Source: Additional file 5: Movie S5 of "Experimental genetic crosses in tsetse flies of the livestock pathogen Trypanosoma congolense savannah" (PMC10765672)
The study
The authors made red and green fluorescent lines of three strains of Trypanosoma congolense savannah, a single-celled livestock parasite, fed them in pairs to tsetse flies (Glossina pallidipes), and dissected the flies to test whether the parasite undergoes sexual reproduction in its vector.

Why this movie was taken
It records live trypanosomes from a fly given strain WG81 expressing red fluorescent protein (RFP) and strain 1/148 expressing green fluorescent protein (GFP), 24 days after infection. Red marks WG81 cells and green marks 1/148 cells; a cell containing both proteins would look yellow in the merge. The cells probably come from the dissected proboscis (mouthparts), but the caption does not say so. The file opens with a blue title card; the image is a single fluorescence view with black bars at the sides. It was filmed on a fluorescence microscope; frame interval and scale are not given.

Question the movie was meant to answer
How do red and green trypanosomes from a mixed infection compare in shape and size, and how do they move relative to each other?

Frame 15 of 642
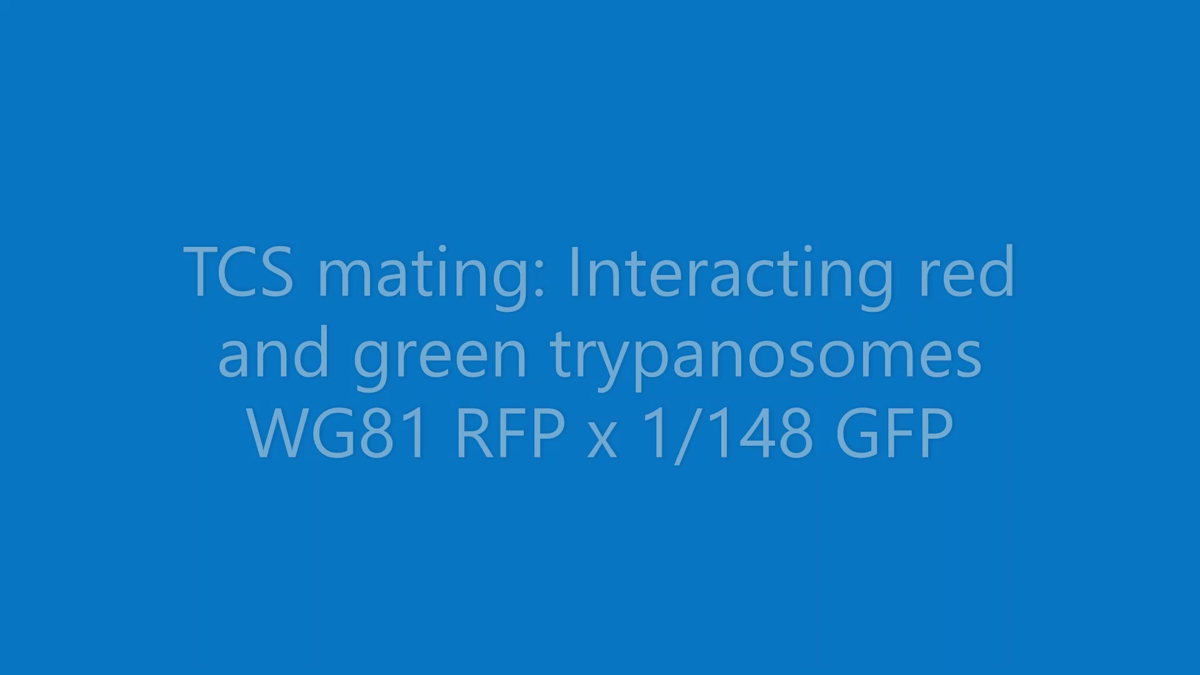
The system is a mixed infection of *Trypanosoma congolense* savannah from a tsetse fly, 24 days after infection: strain WG81 making RFP and strain 1/148 making GFP. Each trypanosome is one slender cell held in shape by a corset of microtubules under its membrane. Its single flagellum runs along the body, and in trypanosomes the beat usually travels from tip to base, pulling the cell flagellum-first and making the body twist and wriggle. In the fly, this species is known to multiply in the midgut, then move forward to the proboscis, where epimastigotes attach by the flagellum and give rise to infective metacyclics. These cells probably come from there.

In the related *T. brucei*, meiosis produces haploid gametes in the salivary glands, and gametes of different strains entwine flagella before fusing. The experiment asks whether *T. congolense* does something similar. Each reporter identifies a cell's parental strain, so cells of both strains can be compared in form and followed as they meet. RFP and GFP together within one cell would suggest fusion or a hybrid, although overlapping cells can mimic this.

For now the frame is only a title card naming the cross. Its words "mating" and "interacting" are the authors' framing; no trypanosome is visible yet, so their state is unknown.

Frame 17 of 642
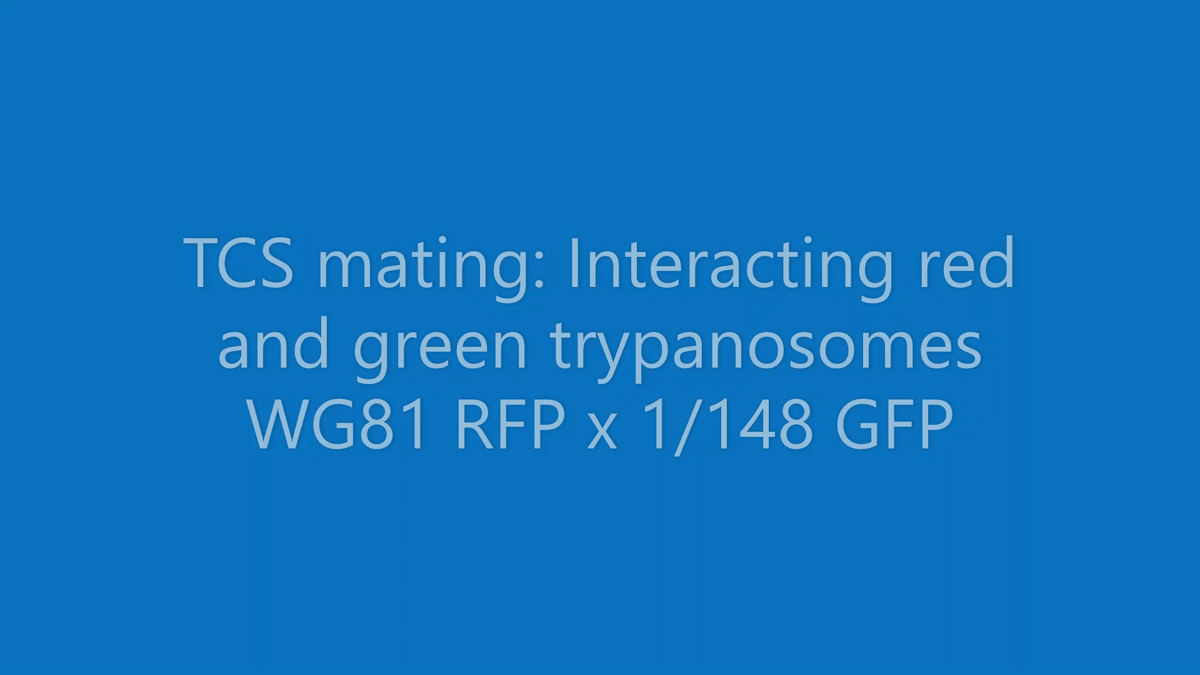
The trypanosomes are still out of view: the movie remains on its title card, so this interval says nothing about how WG81 and 1/148 cells look, swim or meet. The only change is the title text fading in, which has no biological meaning, and the account of the infection so far stands untested.

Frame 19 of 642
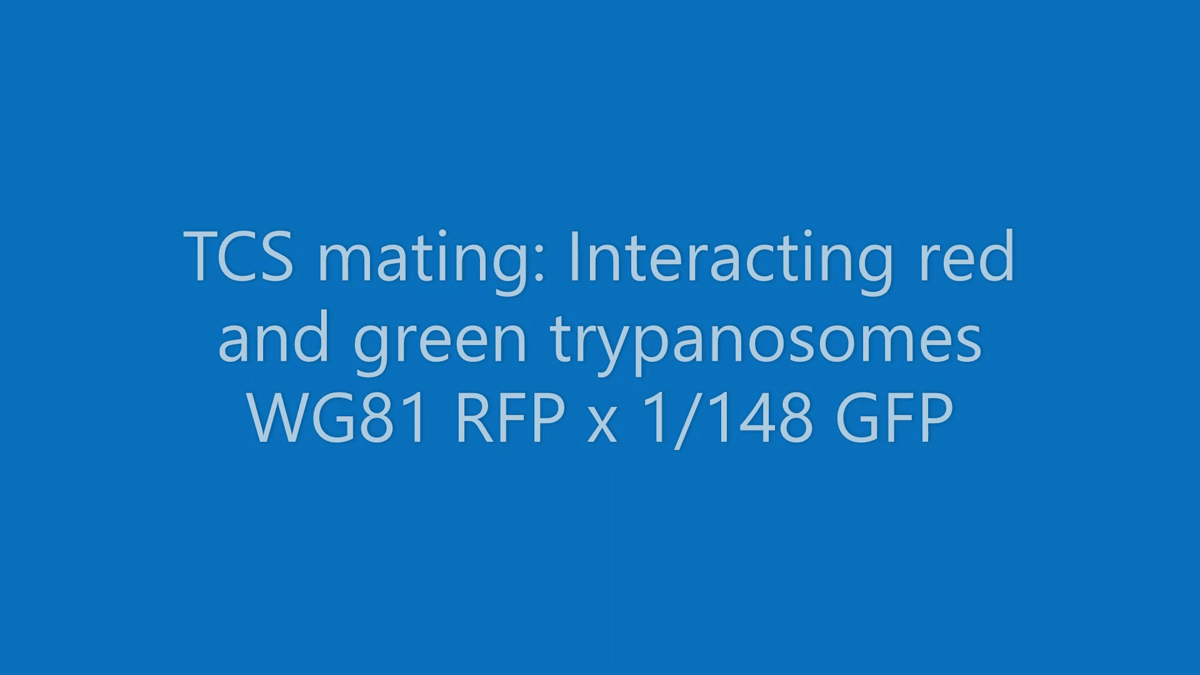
No trypanosome of either strain has come into view: the title card is still finishing its animation, so the interval carries no information about the shape, swimming or contact of WG81 and 1/148 cells. Whether the two strains differ in form, or associate more than chance collisions would produce, remains open until the fluorescence footage begins.

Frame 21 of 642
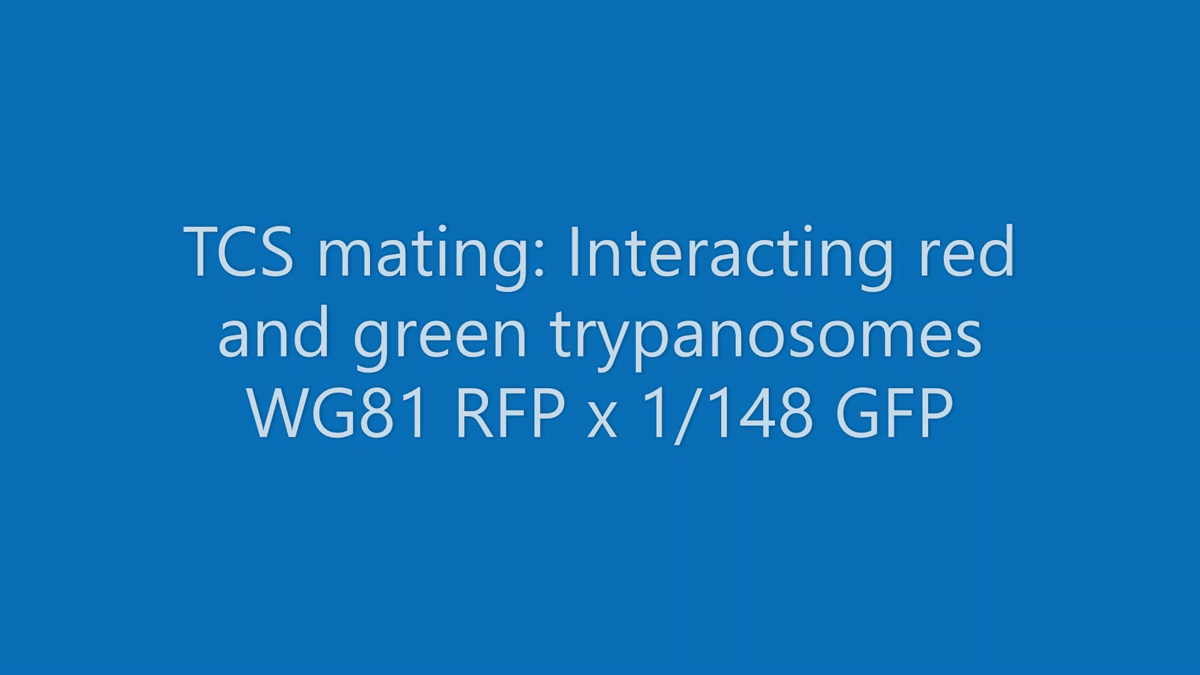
The trypanosomes of both strains are still unseen, because the movie remains on its title card and only the lettering has brightened and shifted slightly. This interval therefore adds no evidence on the form or swimming of WG81 and 1/148 cells, or on whether they seek each other out, and the earlier account stands neither strengthened nor weakened.

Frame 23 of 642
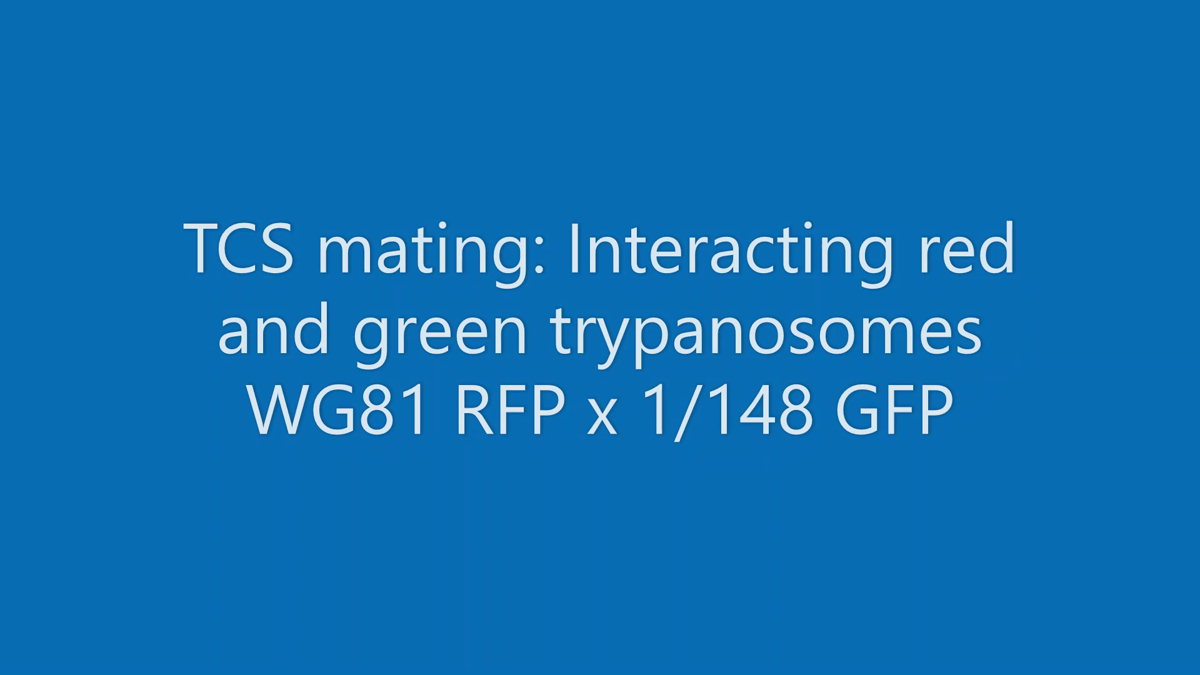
The WG81 and 1/148 trypanosomes have still not appeared: the movie stays on its title card, and the slight brightening and drift of the lettering is animation, not biology. The interval therefore tells us nothing about the cells' shape, swimming or contacts, and the question of whether the two strains interact beyond chance encounters stays open.

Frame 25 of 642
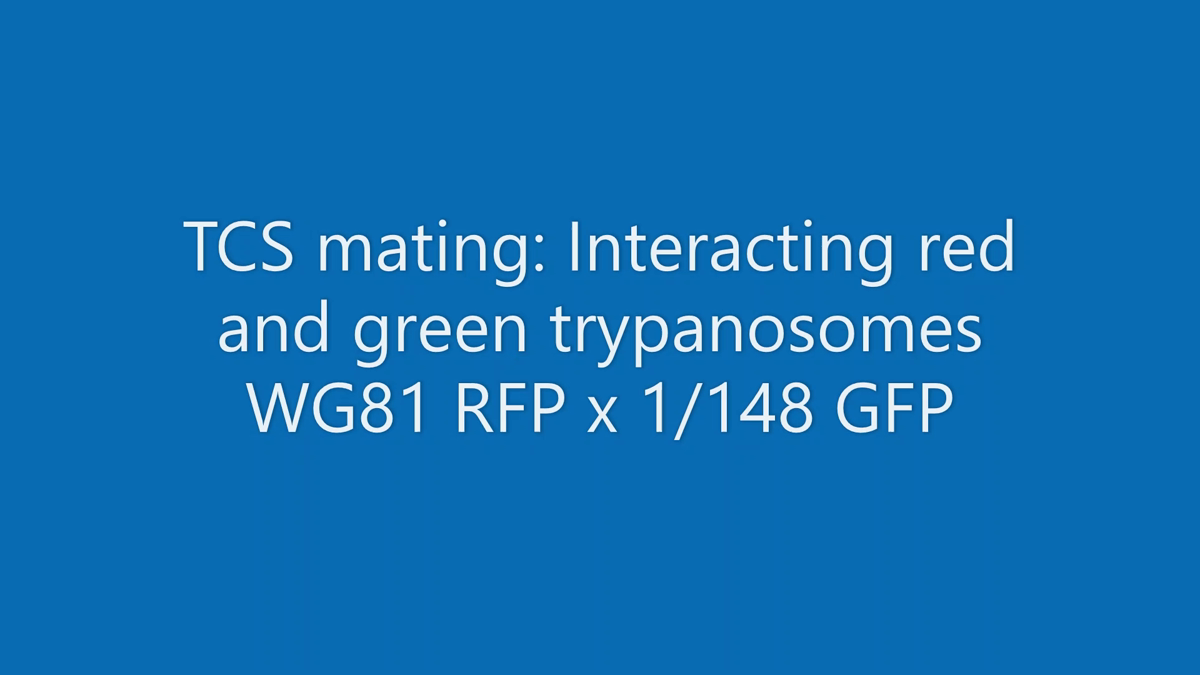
No trypanosome of either strain is visible yet: the movie is still on its title card, where the lettering has only finished brightening. The interval therefore adds no evidence on how WG81 and 1/148 cells compare in shape and size, how they swim, or whether they stay together longer than chance collisions would explain, and the earlier account of the infection remains untested.

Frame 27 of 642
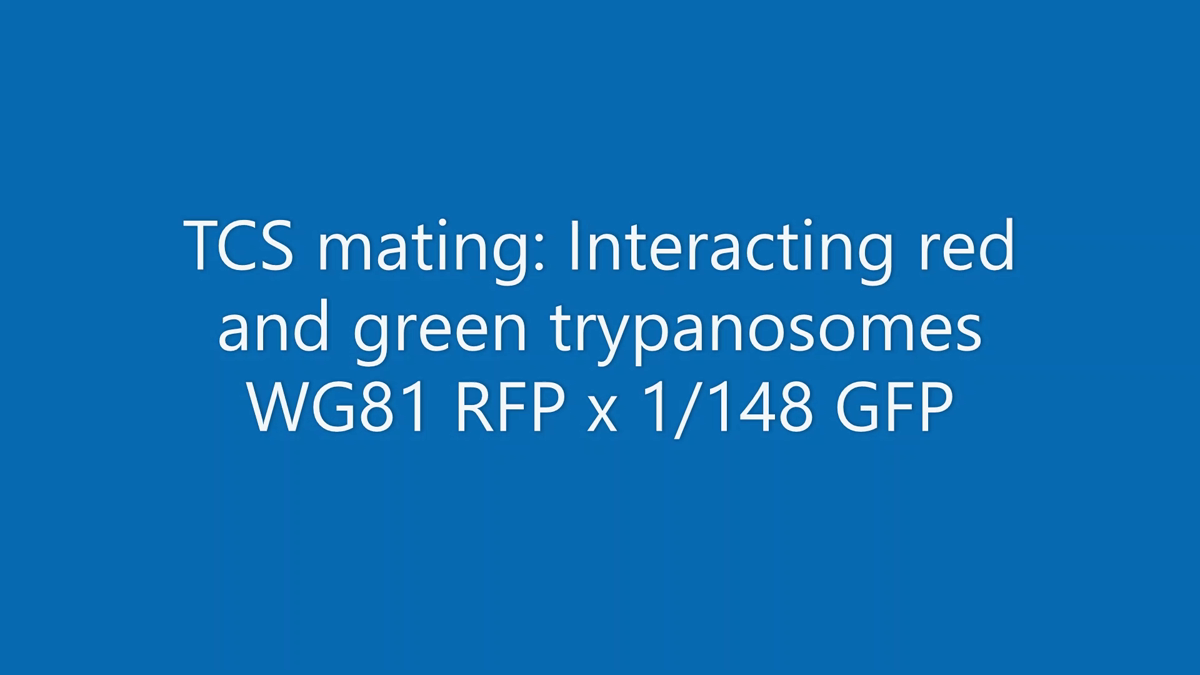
The WG81 and 1/148 trypanosomes remain out of view, because the movie is still on its title card and the lettering is now essentially steady. Nothing in this interval bears on the cells' shape, swimming or contacts, so whether the two strains associate beyond chance encounters is still an open question.

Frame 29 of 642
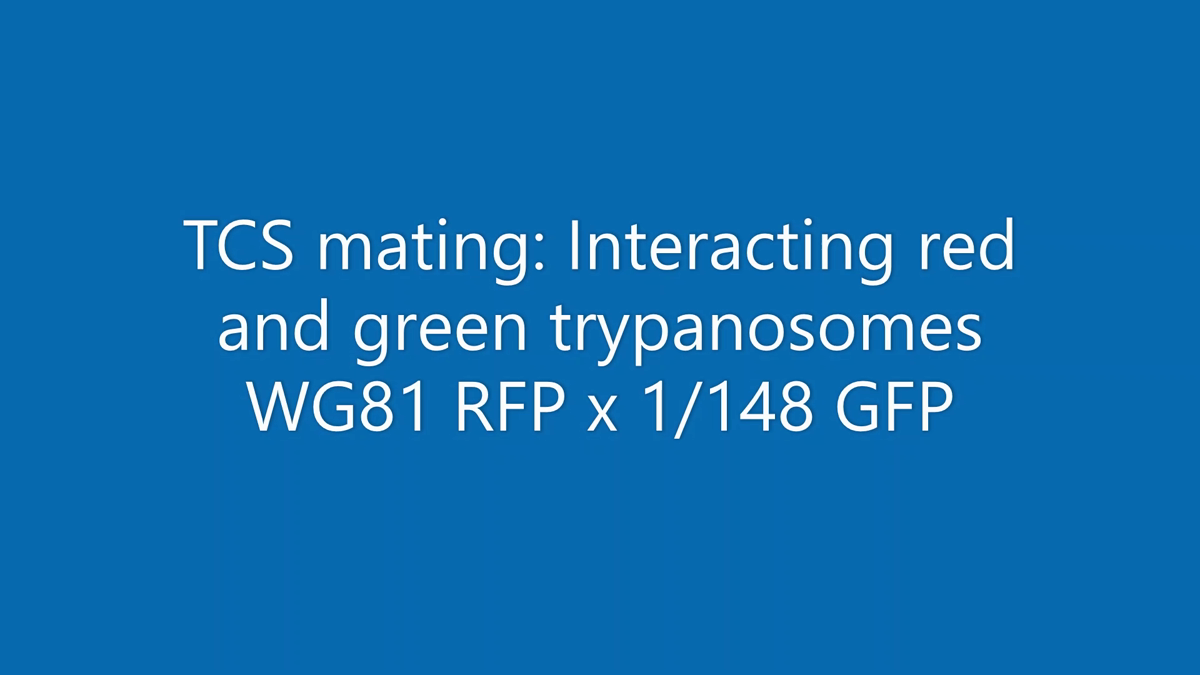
The WG81 and 1/148 trypanosomes are still unseen: the movie holds on its title card, now unchanged, so nothing can yet be said about how the cells are shaped, how they swim or whether they associate. The earlier account of the infection gains no support and loses none, and any mating between the strains remains the title's claim rather than something observed.

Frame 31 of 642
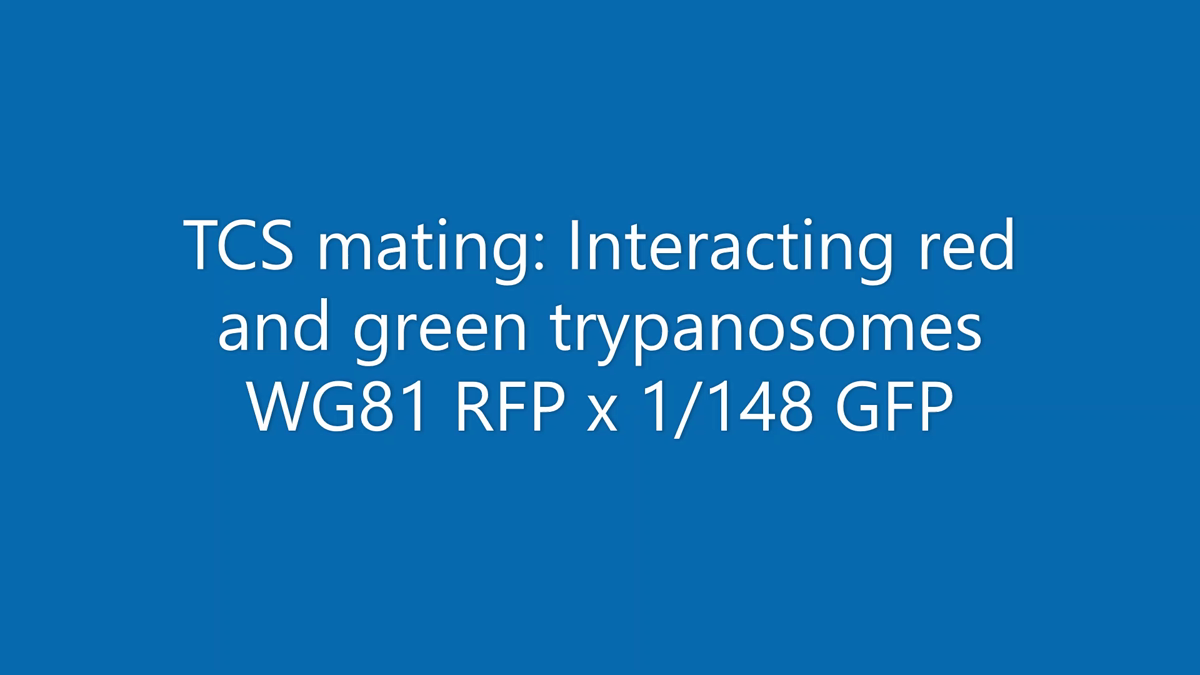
The WG81 and 1/148 trypanosomes have still not come into view: the movie holds on an unchanged title card, so this interval records no swimming, contact or fusion. The relative form and behaviour of the two strains, and whether any cell carries both RFP and GFP, remain untested until the fluorescence footage begins.

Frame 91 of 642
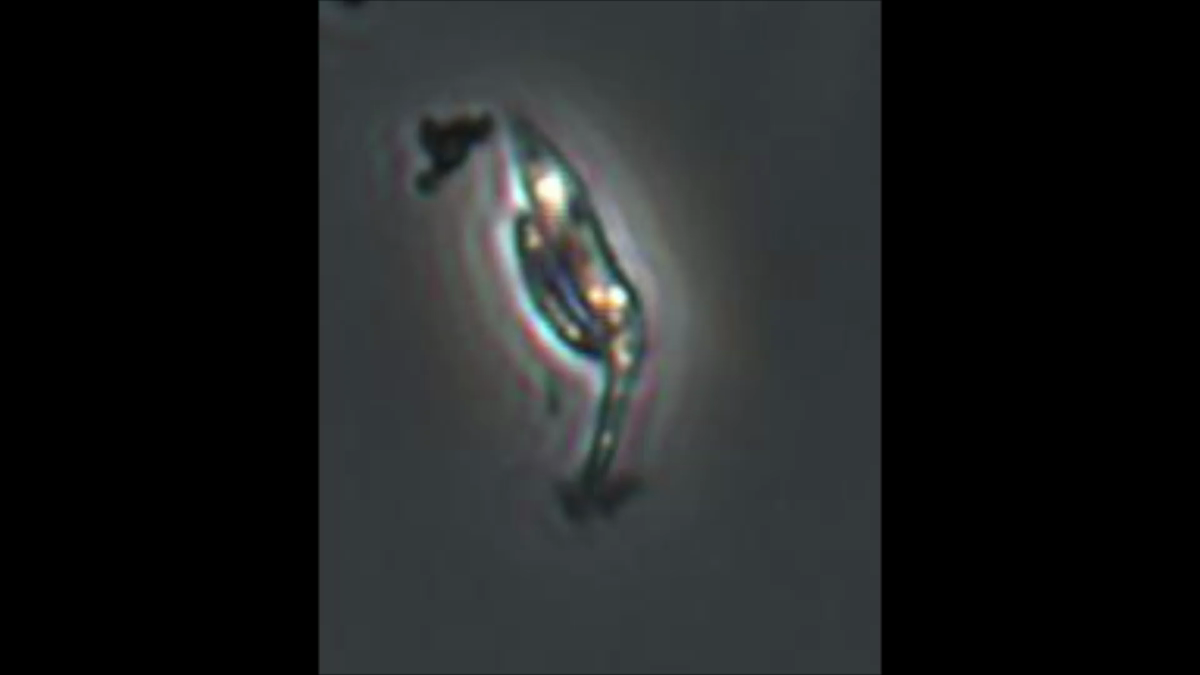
Trypanosomes are now in view, apparently at least two live cells pressed side by side. One long body narrows into a slender extension, and a shorter curved body lies along its wider part, meeting it at both ends with a gap between. Close contact is what pairing before fusion would require, but so would a chance tangle of swimming cells, a late division with daughters still joined, or one cell folded on itself. A single frame cannot separate these.

Contrary to the earlier expectation of fluorescence from the first footage, this looks like phase contrast: haloed outlines reflect refractive index, and the coloured fringes are optical. Neither RFP nor GFP can be read, so no strain can be assigned. The bright spots inside are probably refractile granules or thick, overlapping regions rather than reporter. The slender extension, perhaps the flagellar end, reaches a dark clump that may be snagging it. Beating and swimming cannot yet be judged.

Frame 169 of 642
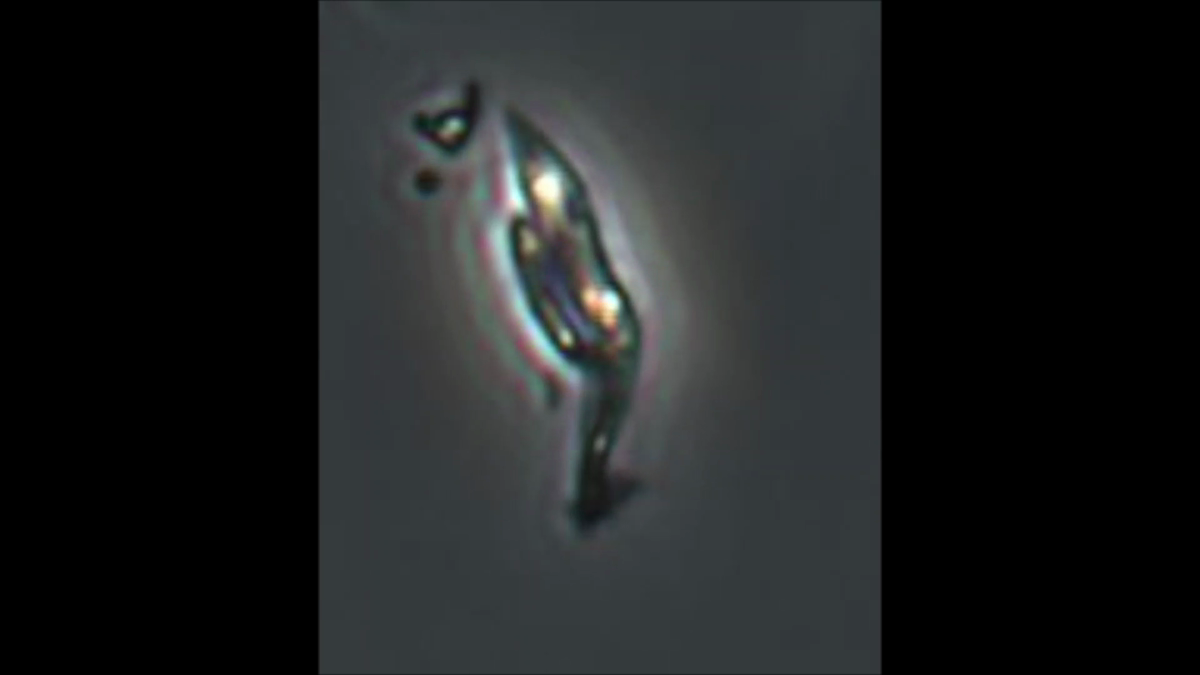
The trypanosomes are alive and moving, but going nowhere. The slender extension swings one way, back, and over again, alternating between a thin, sharp profile and a broader, darker one, as if it twists in and out of focus. Dynein-driven bending of the flagellum probably produces this, which supports the extension being a flagellar end. A short dark thread also shows beyond the dark clump in some images (frames 121, 133 and 145) and not in others. It is probably the free flagellar tip, still beating. If so, the clump sits partway along the flagellum, and snagging there, or attachment to the glass, remains plausible.

The wide region hardly moves: its bright spots and the gap between the bodies persist, so the cells are neither rolling nor separating. Contact this steady makes a passing collision less likely, but cells stuck together, late division or one folded cell still fit. I see no flagella winding together and no fusion. The other clump's shape changes probably reflect loose particles jostled by fluid. Strain still cannot be assigned without fluorescence.

